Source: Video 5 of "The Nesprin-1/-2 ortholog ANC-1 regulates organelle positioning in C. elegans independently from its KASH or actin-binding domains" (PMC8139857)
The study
The authors work on ANC-1, a giant KASH protein of C. elegans related to mammalian Nesprin-1 and -2, and ask what it does for the placement of nuclei and other organelles in hyp7, the large syncytium that makes up most of the adult hypodermis. They compare wild type with anc-1 mutants in living worms.

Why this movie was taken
It follows lipid droplets in hyp7 of a young adult carrying the null allele anc-1(e1873); a companion movie shows wild type. The single red channel is MDT-28::mCherry, a lipid droplet marker expressed from the transgene ldrIs2. Nuclei, cell borders and other organelles are not labelled. One panel, with a clock at top left running from 0 to 9.412 s; images were taken about every 0.24 s for about 10 s, and the file may repeat images. Scale bar 10 µm. Whether the worm was immobilised for this movie is not stated.

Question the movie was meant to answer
How do lipid droplets in the hypodermis of an anc-1 null worm behave over several seconds, in their arrangement and in their positions relative to one another?

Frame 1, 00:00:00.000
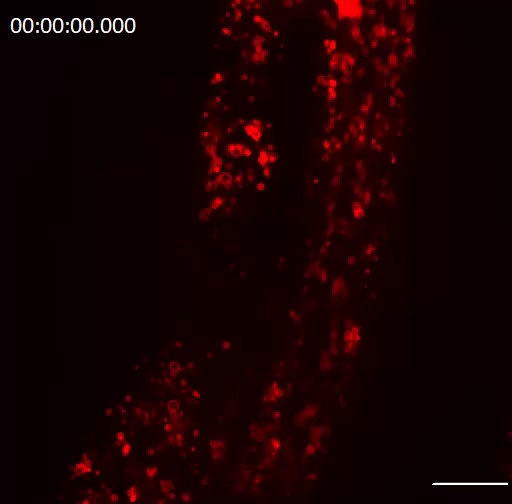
Hyp7 is a thin, multinucleate syncytium under the worm's cuticle, so its nuclei and organelles share one cytoplasm that is strained whenever the body bends. Earlier work showed that ANC-1, a giant protein with an actin-binding N-terminus and a membrane-embedded KASH end, holds hyp7 nuclei in place. In e1873 animals it is missing, and the movie asks whether lipid droplets, which have no nuclear envelope, still keep their positions.

Each droplet is a neutral-lipid core inside a phospholipid monolayer. MDT-28, the worm's perilipin-like protein, coats that surface, so the largest droplets, about 1–2 µm across, appear as hollow rings while smaller ones blur into solid spots.

At this moment the droplets are unevenly spread. They fill two bands running along the curved body, some isolated and others packed into clumps a few micrometres wide, and one band is interrupted by a long stretch with almost none. The dark lane between the bands may be where hyp7 thins over muscle or meets the seam, but nothing labels those tissues, and parts may simply lie out of focus. A single frame cannot show whether this patchiness reflects lost anchorage. The rings and clumps beside the droplet-poor stretch are good landmarks: if the cytoplasm is well tethered, their spacing should hold as the body moves.

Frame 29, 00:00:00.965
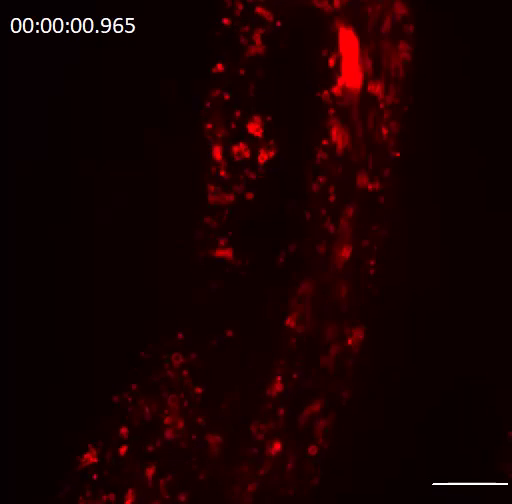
Part of the hyp7 cytoplasm appears to have broken into a sudden flow, carrying droplets along the body axis while others stay put. For the first half second nearly the whole field drifts back about 0.5 µm with little change in droplet spacing, so the body probably moved slightly first. Then droplets in the larger band smear into lengthwise streaks the opposite way, and the front of a bright mass slides some 10–11 µm in under half a second, fastest at the start. In the other band, the ring beside the droplet-poor stretch is lost from its place and material spills several micrometres into that gap, yet the clumps just above barely shift.

The body itself moves only about 1 µm or less, so the worm is not simply being displaced, and a focus change would not streak droplets along one axis. Roughly 20 µm/s is also far above typical motor transport. Probably muscle contraction pushes poorly tethered cytoplasm, which shears past more stationary regions, as expected if ANC-1 normally resists such flow. The bright mass is unidentified, and could lie in deeper tissue sliding beneath hyp7.

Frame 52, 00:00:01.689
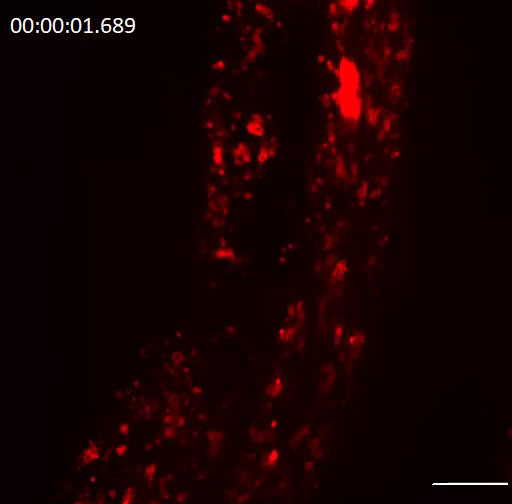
The flow is slowing, and the droplets it carried have not sprung back. The bright mass slides on another 4 µm in the same direction, slowing from about 7 to 3–4 µm/s, while more bright material comes into view behind it. As motion slows, the streaks around it sharpen into separate spots and rings, so they were moving droplets, not deformed ones.

Droplets within this one band move by different amounts. Clumps farther along advance about 1–2 µm, whereas a spot near the body edge stays put, as do the clumps in the other band. Neighbours are therefore being rearranged, not carried as a block. The other band has mostly settled, with the smeared patch there now resolving into rings.

An elastically tethered cytoplasm would be expected to recoil once the push fades. Coasting without return looks more like viscous flow, consistent with lost anchorage, although the driving force may simply not have reversed yet. The steady body edge again argues against whole-worm movement.

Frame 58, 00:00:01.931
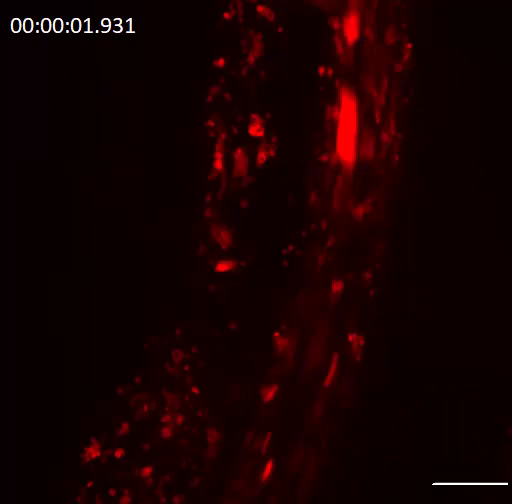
The flow surges again in the same direction, so the cytoplasm is probably being driven in pulses, perhaps by successive muscle contractions. The bright mass slides another 5 µm or so in one interval, about 20 µm/s, matching its earlier peak, and a second mass follows it by roughly 4 µm. Droplets around them blur back into lengthwise streaks, so the masses' longer, narrower shape is probably motion during exposure rather than stretching.

The shear stays local. Farther along the same band, one clump advances about 2 µm while another near the body edge holds its place. In the other band, the bright droplet group edging the droplet-poor gap shifts nearly 2 µm into it and a neighbouring clump smears, yet the clump just above, the ring across the gap and the body outline barely move.

With no recoil before this second push, displacement is accumulating, as expected of weakly tethered cytoplasm. Deeper tissue sliding beneath hyp7 still cannot be excluded for the bright masses.

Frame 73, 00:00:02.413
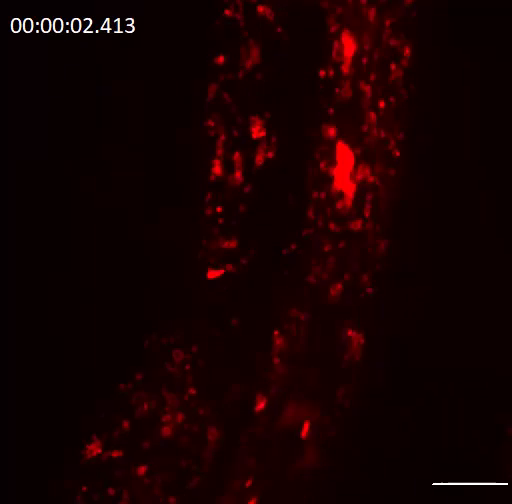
The cytoplasmic stream is slowing again but still runs the same way, with no recoil, and it is pulling its contents apart. The leading bright mass advances about 5.5 µm, falling from roughly 15 to 7–8 µm/s. The second mass covers less than half that and nearly stalls, so the gap between them widens from about 13 to 16 µm. A rod-like droplet group farther along runs 8–9 µm along the body's curve, passing within a few micrometres of an edge clump that hardly moves.

A pair of spots only about 3 µm to the side of the leading mass's path also holds its place after the mass has passed. Such steep slip between neighbours fits fluid shearing past residual attachments, rather than cytoplasm moving as one elastic sheet. What still anchors the stationary droplets without ANC-1 is unknown.

As the flow slows, streaks resolve into many separate droplets and the leading mass shows a lobed outline, suggesting a droplet cluster, although a deeper origin remains possible. In the other band, the group edging the gap shifts about 1.5 µm while its main clump and the rings beyond stay put.

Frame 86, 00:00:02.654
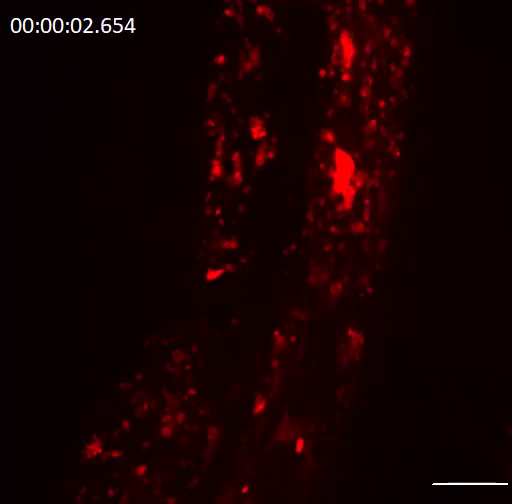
The stream is braking across hyp7, but unevenly, and nothing has yet turned back. The leading mass's rear advances only about 1 µm (4–5 µm/s) while its front barely moves, so it shortens. The row of droplets just ahead also shifts very little. The mass may be compacting against slower contents, although less motion during the exposure would also shorten it. As it slows, a small ring appears near its front end. This favours a cluster of MDT-28-coated droplets, but a droplet overlying deeper tissue could look the same.

The second mass has almost stopped. Farther along the same band, the rod-like group still travels about 2 µm, near 9 µm/s and half its earlier speed, past an edge clump that moves only a few tenths of a micrometre. In the other band, even the group edging the gap is nearly still.

The drive is probably fading, with different parts of the cytoplasm stopping at different times. The new spacing persists for now, again without visible elastic return.

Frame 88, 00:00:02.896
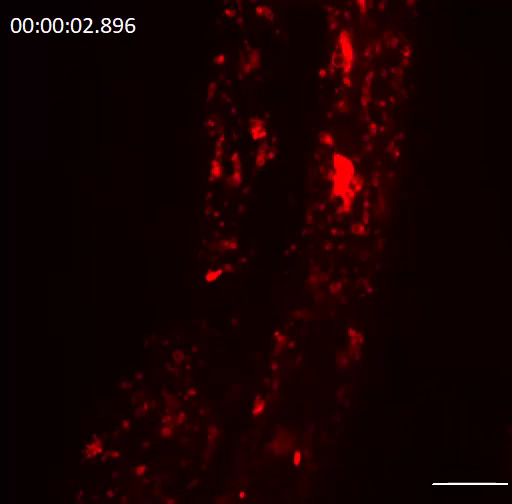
The stream around the leading mass has nearly stopped, and the steep slip beside it has almost gone. The mass's rear creeps forward about 0.6 µm (2–3 µm/s) and its front about half as far. A spot trailing it and the row ahead drift a few tenths of a micrometre the same way, while the pair of spots that held still during the surge stays where it was. The mass's length changes little, so much of its earlier shortening was probably reduced motion during the exposure.

The second mass holds its place, and a hollow ring sharpens beside it; together with small spots resolving along the leading mass's flank, this favours droplet clusters, without ruling out deeper tissue. Farther along, the rod-like group still runs nearly 2 µm (7–8 µm/s) past clumps that shift 0.3 µm or less, so flow persists locally.

The other band is essentially still. The displaced droplets show no recoil, consistent with weak elastic tethering, though the push may not have fully ended.

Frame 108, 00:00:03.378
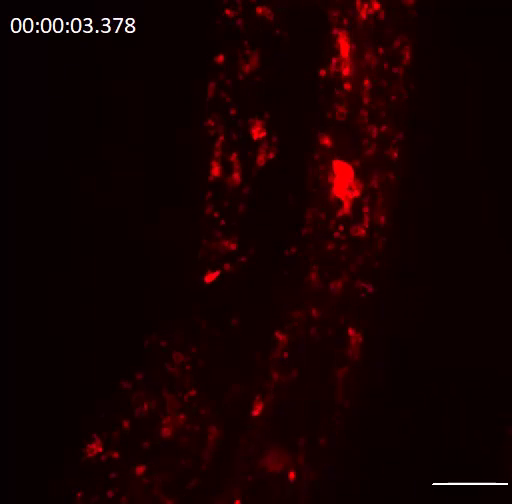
Around the leading mass the flow in hyp7 is now little more than a creep, and it still runs forward, but farther along the body it remains several times faster. The mass's rear advances about 0.8 µm over the interval (1.6 µm/s) and its front about half that, while the spot trailing it and the row ahead drift 0.2–0.3 µm the same way. The rod-like group slows from about 6–7 to 3–4 µm/s, and a hazy body beside it travels along at a similar pace, while clumps next to their course shift 0.3 µm at most. Slip between neighbours is fading but not gone.

As motion subsides, an arc-like streak beside the second mass separates into distinct droplets. Small rings and spots also sharpen behind and ahead of the leading mass. The second mass narrows without being carried forward. This may be a small change in focal depth, since a ring beyond the droplet-poor gap blurs meanwhile.

The other band is nearly still. With no reversal as the drive wanes, the new droplet arrangement persists, as expected of weakly tethered, viscous cytoplasm, though residual push could still mask slow recoil.

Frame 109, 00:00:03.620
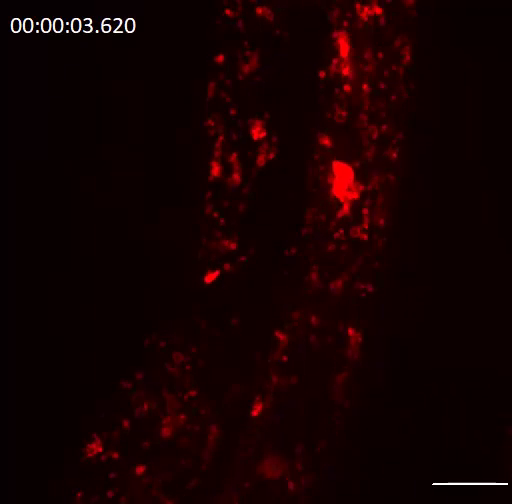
The stream around the leading mass has almost come to rest, still with no reversal, while flow farther along hyp7 continues. The mass creeps forward about 0.2 µm (under 1 µm/s) and keeps its shape, and the spot trailing it holds its place. A few droplets in the same band still drift 0.2–0.5 µm (1–2 µm/s), some next to others that do not move, so a slow slip between neighbours remains. The droplets just ahead of the mass resolve into clearer rings and spots as motion subsides.

Farther along the body, the rod-like group abruptly loses more than half its brightness. What is probably the same group, now faint, lies about 1.2 µm farther on, roughly 5 µm/s, so it has not slowed with the mass; it may have sunk out of the focal plane. The hazy body beside it shifts almost 1 µm the same way, near 4 µm/s. Different parts of the cytoplasm are therefore stopping at different times.

The other band is still. Around the mass, with the push nearly gone, the droplets remain in their displaced arrangement, which makes fast elastic recoil less likely. Slower recovery has not been ruled out.

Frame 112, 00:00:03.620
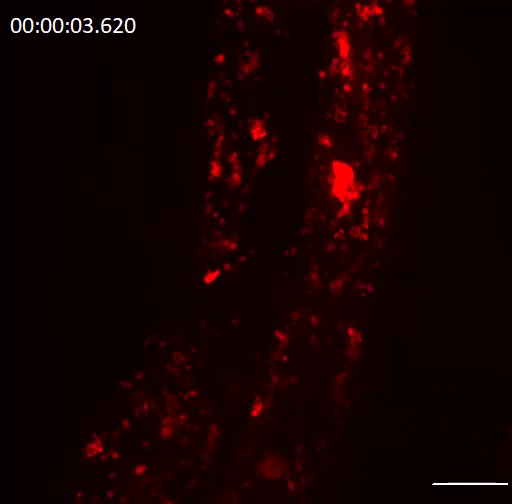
No biological time has passed: the clock still reads 3.620 s and every droplet, ring and clump is exactly where it was, so this is the same exposure repeated. The stillness therefore cannot count as evidence that the hyp7 cytoplasm has come to rest, or that its droplets fail to recoil. Whether the displaced droplets stay put, creep back or are pushed again without ANC-1 depends on the next new exposure.

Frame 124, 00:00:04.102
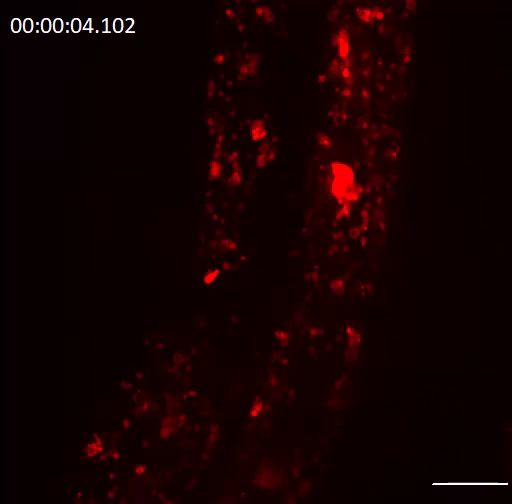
The flow in hyp7 has not stopped but around the masses has narrowed to a slow residual creep, still forward. The leading mass moves only 0.1–0.2 µm in about 0.5 s, and the spot trailing it and the ring just ahead nearly hold their places. Yet small droplets behind the leading mass, alongside the second mass, drift 0.5–1 µm in the same direction, at a steady 1–2 µm/s, while the second mass stays put. That matches their earlier pace, so this slip persists rather than fades.

Farther along, the hazy body moves roughly another 1.5 µm (3–4 µm/s) and dims, and what is probably the faint rod-like group slides out of view the same way. This supports faster flow continuing there, though both lie out of focus and could be in deeper tissue. A clump a few micrometres from their course hardly moves.

The other band's main clumps are still. The displaced droplets have now held their new positions without recoil, as expected of weak elastic tethering. Some push probably remains, however, so slow recovery has not been tested.

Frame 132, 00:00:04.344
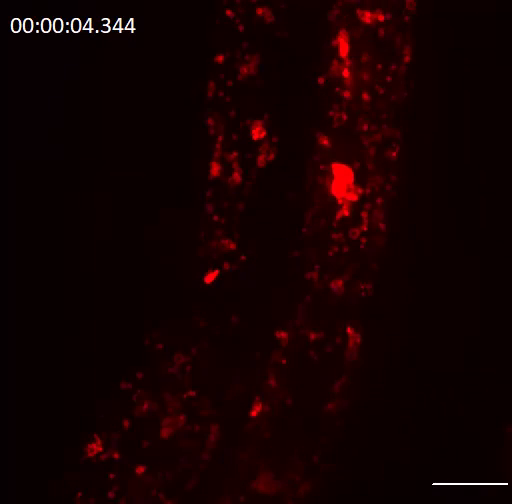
The hyp7 cytoplasm is mostly at rest near the leading mass, yet a slow forward slip continues behind it. The leading mass, the second mass and the ring just ahead now hold position within measurement error. Small droplets between the second mass and the body edge still move about 0.3–0.5 µm, or 1–2 µm/s, the same pace as before. Other small spots sharpen nearby, probably through slower motion or a slight change in depth.

Because these droplets pass a stationary mass only a few micrometres away, they cannot be moving with the whole worm or as part of one rigid sheet. A weak push probably persists, with the masses held by residual attachment, crowding or position at another depth.

Farther along the body, the hazy body shifts another 0.5–1 µm and stays dim, although it is out of focus. The other band's main clumps are still. Nothing has turned back, so the displaced arrangement persists; with slow forward motion continuing, this remains an incomplete test of recoil without ANC-1.

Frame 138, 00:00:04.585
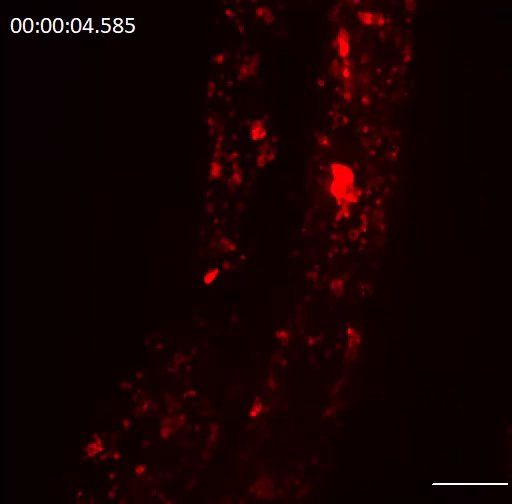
The forward creep in hyp7 continues, and droplets between the two masses are slowly closing on the leading one. The leading mass, the second mass with the spot at its tip and the ring just ahead stay within about 0.1 µm of their positions. Between them, a ring group and several small droplets advance 0.2–0.5 µm, or 1–2 µm/s, with no clear slowing. The ring group now shows its hollow outline more clearly, while beside the leading mass hazy arcs resolve into small droplets, perhaps because motion is slower there or depth has shifted.

Slip also persists farther along: one small droplet group moves roughly 0.6 µm, while clumps on either side barely shift. The dim hazy body keeps fading, so its motion is hard to measure.

The other band's main clumps remain still, and nothing recoils. Droplet spacing is therefore still changing locally well after the main surge, consistent with a poorly tethered cytoplasm under weak residual push. Why the masses resist that push is unknown.

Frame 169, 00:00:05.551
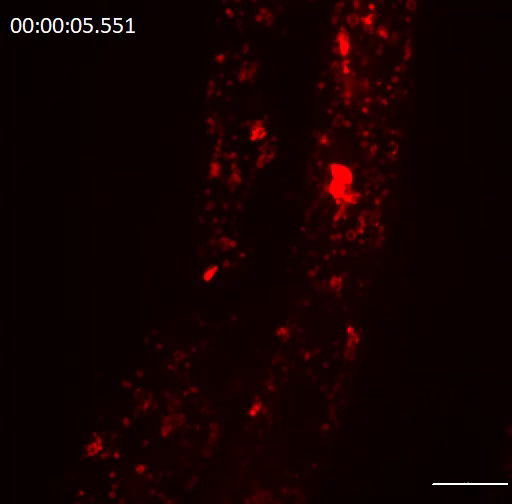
The slow forward creep in hyp7 continues at about its earlier pace, with no new surge, and a first hint of backward movement appears elsewhere. Farther along the body, a small droplet group advances steadily by about 2 µm in 1 s, between two flanking clumps only a few micrometres away that hold their places or edge back by up to 0.3 µm. Behind the leading mass, an elongated group beside the second mass separates into distinct droplets, one moving forward roughly 1.5 µm, while rings and spots come into view around it. Both masses stay put.

A clump some 14 µm ahead of the leading mass retreats about 0.4–0.5 µm, and the group edging the gap in the other band about 0.3 µm. This could be slight elastic recoil or a small body relaxation, but it is a small fraction of the earlier displacement. Neighbours are therefore still changing spacing rather than returning to it, consistent with weak tethering without ANC-1. What sustains the creep is not visible.

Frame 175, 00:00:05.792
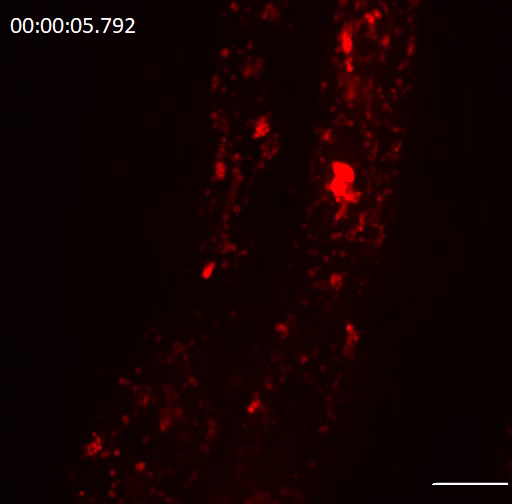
The hyp7 cytoplasm appears to be entering another bout of local flow, this time with a slight movement of the body itself. In the other band, a droplet clump beside a group that stays intact smears into a lengthwise streak roughly 4–5 µm long. Between the leading and second masses, small droplets toward the body edge also elongate along the body. Both masses keep their shapes, and rings just ahead of the leading one stay sharp, so a general focus change or camera blur does not explain this. The direction of the new flow cannot yet be read.

Many landmarks in both bands also shift together by about 0.3–0.9 µm, most in the upper part of the other band, while the distant edge clump hardly moves. That pattern suggests slight body bending, so the small retreat I noted before may have been its start rather than elastic recoil. Probably a new muscle contraction is straining the syncytium, and without ANC-1 some droplets slip past neighbours that follow the body.

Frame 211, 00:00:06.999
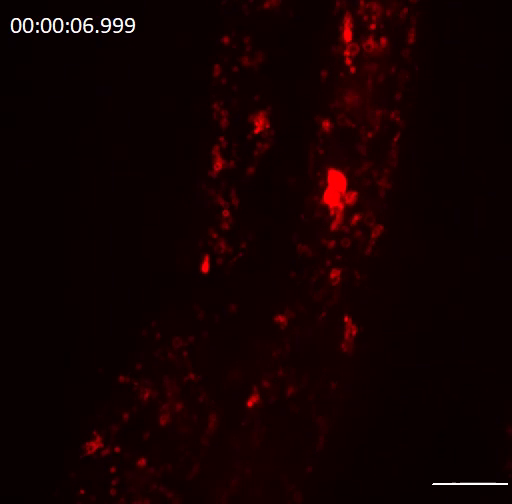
Two parts of the same band now move in opposite directions, so droplets are again changing neighbours. After about half a second almost in place, the leading mass resumes forward motion, gaining roughly 1 µm at 1.5–2 µm/s and shifting slightly sideways. The spot behind it retreats steadily by about 1.4 µm, widening their spacing by over 2 µm. The clump ahead also retreats about 0.6 µm, while rings just in front of the mass drift forward with it.

Elsewhere, the second mass and the other band's clumps retreat 0.8–1.6 µm, whereas the distant edge clump scarcely moves. This graded shift suggests slight bending or relaxation of the body. Elastic recoil is less likely, because many retreating landmarks barely moved during the surge, and the most displaced mass goes the other way. The other band's streak has resolved into droplets, so that flow was brief.

Weakly tethered cytoplasm could shear like this without ANC-1, although the mass might instead lie in deeper tissue.

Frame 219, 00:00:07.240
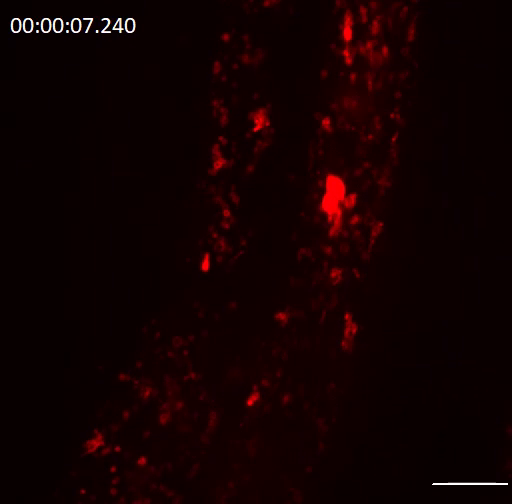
A new surge is starting in hyp7, in the same direction as the earlier ones and while the leading mass is already creeping. The mass gains almost 0.9 µm in one interval, speeding up from 1.5–2 to roughly 3.5 µm/s, still far below its earlier 20 µm/s. Around the second mass, sharp rings and droplets smear into lengthwise streaks, whereas the second mass itself moves only about 0.2 µm. Rings just ahead of the leading mass also lose their outlines.

The spot behind the leading mass, the other band's main clump and the group edging its gap instead retreat 0.2–0.4 µm and stay recognisable. Forward flow is therefore running against a slight backward body shift. Probably another contraction is pushing weakly tethered cytoplasm, so spacing is lost again before any recovery from the first surges. Sliding of deeper tissue remains possible for the mass, but would less easily explain the smearing of many separate droplets.

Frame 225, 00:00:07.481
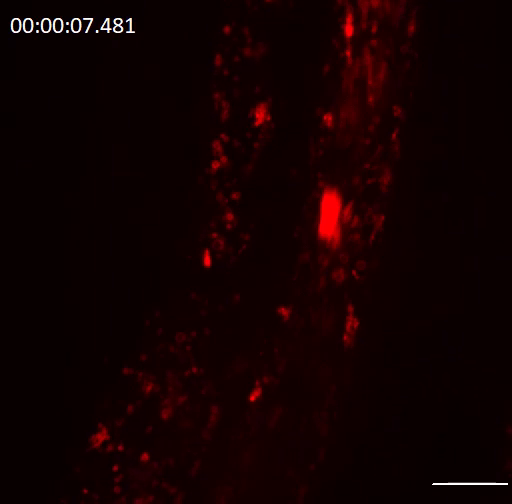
The new surge has gathered force in hyp7, driving a stream of droplets one way while the body shifts the other. The leading mass advances about 2–3 µm, accelerating from about 3.5 to roughly 10 µm/s, still about half its earlier peak. Its outline becomes a smooth block, probably motion during the exposure. A smaller group on its flank smears and moves the same way, but only about half as far, so the mass is already slipping past it.

Droplets near the second mass smear into lengthwise streaks, yet the spot behind the leading mass and droplets along the body edge stay compact, so the stream is bounded on both sides. These and the other band's landmarks retreat about 0.5–1 µm. Even the distant edge clump now joins them, and many rings in that band stay sharp, arguing against a focus change.

Body shift and stream speed up together, supporting muscle contraction as the drive. The mass slips about 3 µm past its neighbour, as expected if losing ANC-1 weakens tethering, though deeper tissue could contribute to the mass.

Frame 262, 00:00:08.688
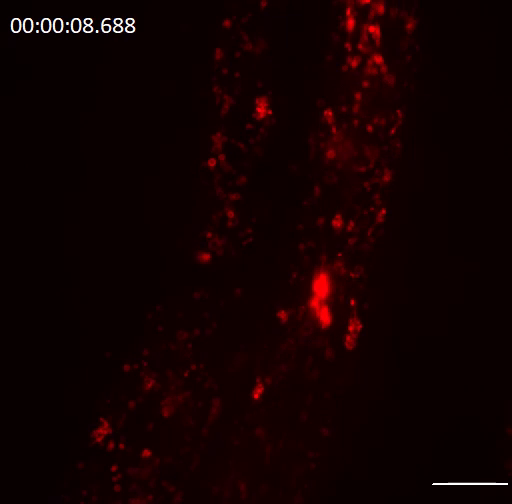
The stream in hyp7 peaks and then brakes slowly, and the contents it set moving separate. The leading mass advances about 11 µm in 1.2 s, reaching roughly 12–13 µm/s before easing to about 7 µm/s, so it is still travelling. The small group on its flank goes only about 1.5 µm, then stops and resolves into a compact knot of rings as the mass slides on past it.

The mass now lies between two clumps that shift forward only about 0.5 µm, while the other band's main clump and the distant edge clump each drift back about 0.8 µm. With less motion during exposure, the mass appears as several lobes, and the streaks around the second mass become many separate droplets.

Neighbours have thus been parted by about 10 µm without recoil, as weak tethering without ANC-1 would predict. The mass itself could still be deeper tissue, but the streaked droplets also moved.

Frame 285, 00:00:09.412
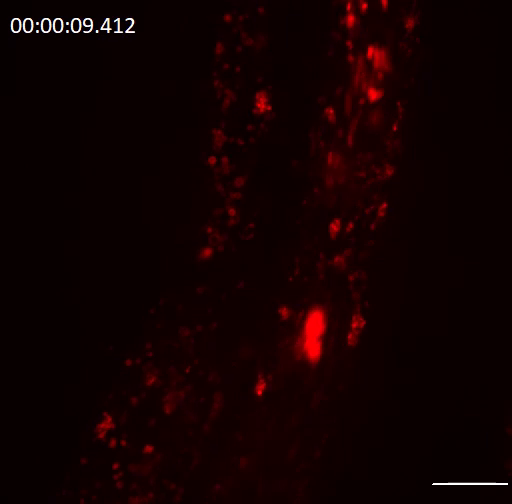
The stream in hyp7 has stopped braking and is picking up again, so the movie ends with droplets still being displaced. The leading mass advances almost 5 µm in 0.7 s, with its speed edging up from about 5–6 to 7–8 µm/s, and slides past the two clumps beside it. Its rear lobe gains on its front lobe, so it is not a rigid body. Near the second mass, droplets sharp at the start smear lengthwise while bright groups move forward several micrometres, fastest at the end. The stalled knot of rings also creeps forward slightly less than 1 µm.

The clumps beside and ahead of the mass, and the other band's main clump, drift back about 0.4–1 µm instead. Body shift and stream again quicken together, supporting muscle-driven flow.

Across three surges, neighbours were separated by many micrometres without visible recoil, as expected if ANC-1 normally tethers hyp7 cytoplasm. Full relaxation was never seen, and the mass remains unidentified; attributing this to ANC-1 needs the wild-type comparison.

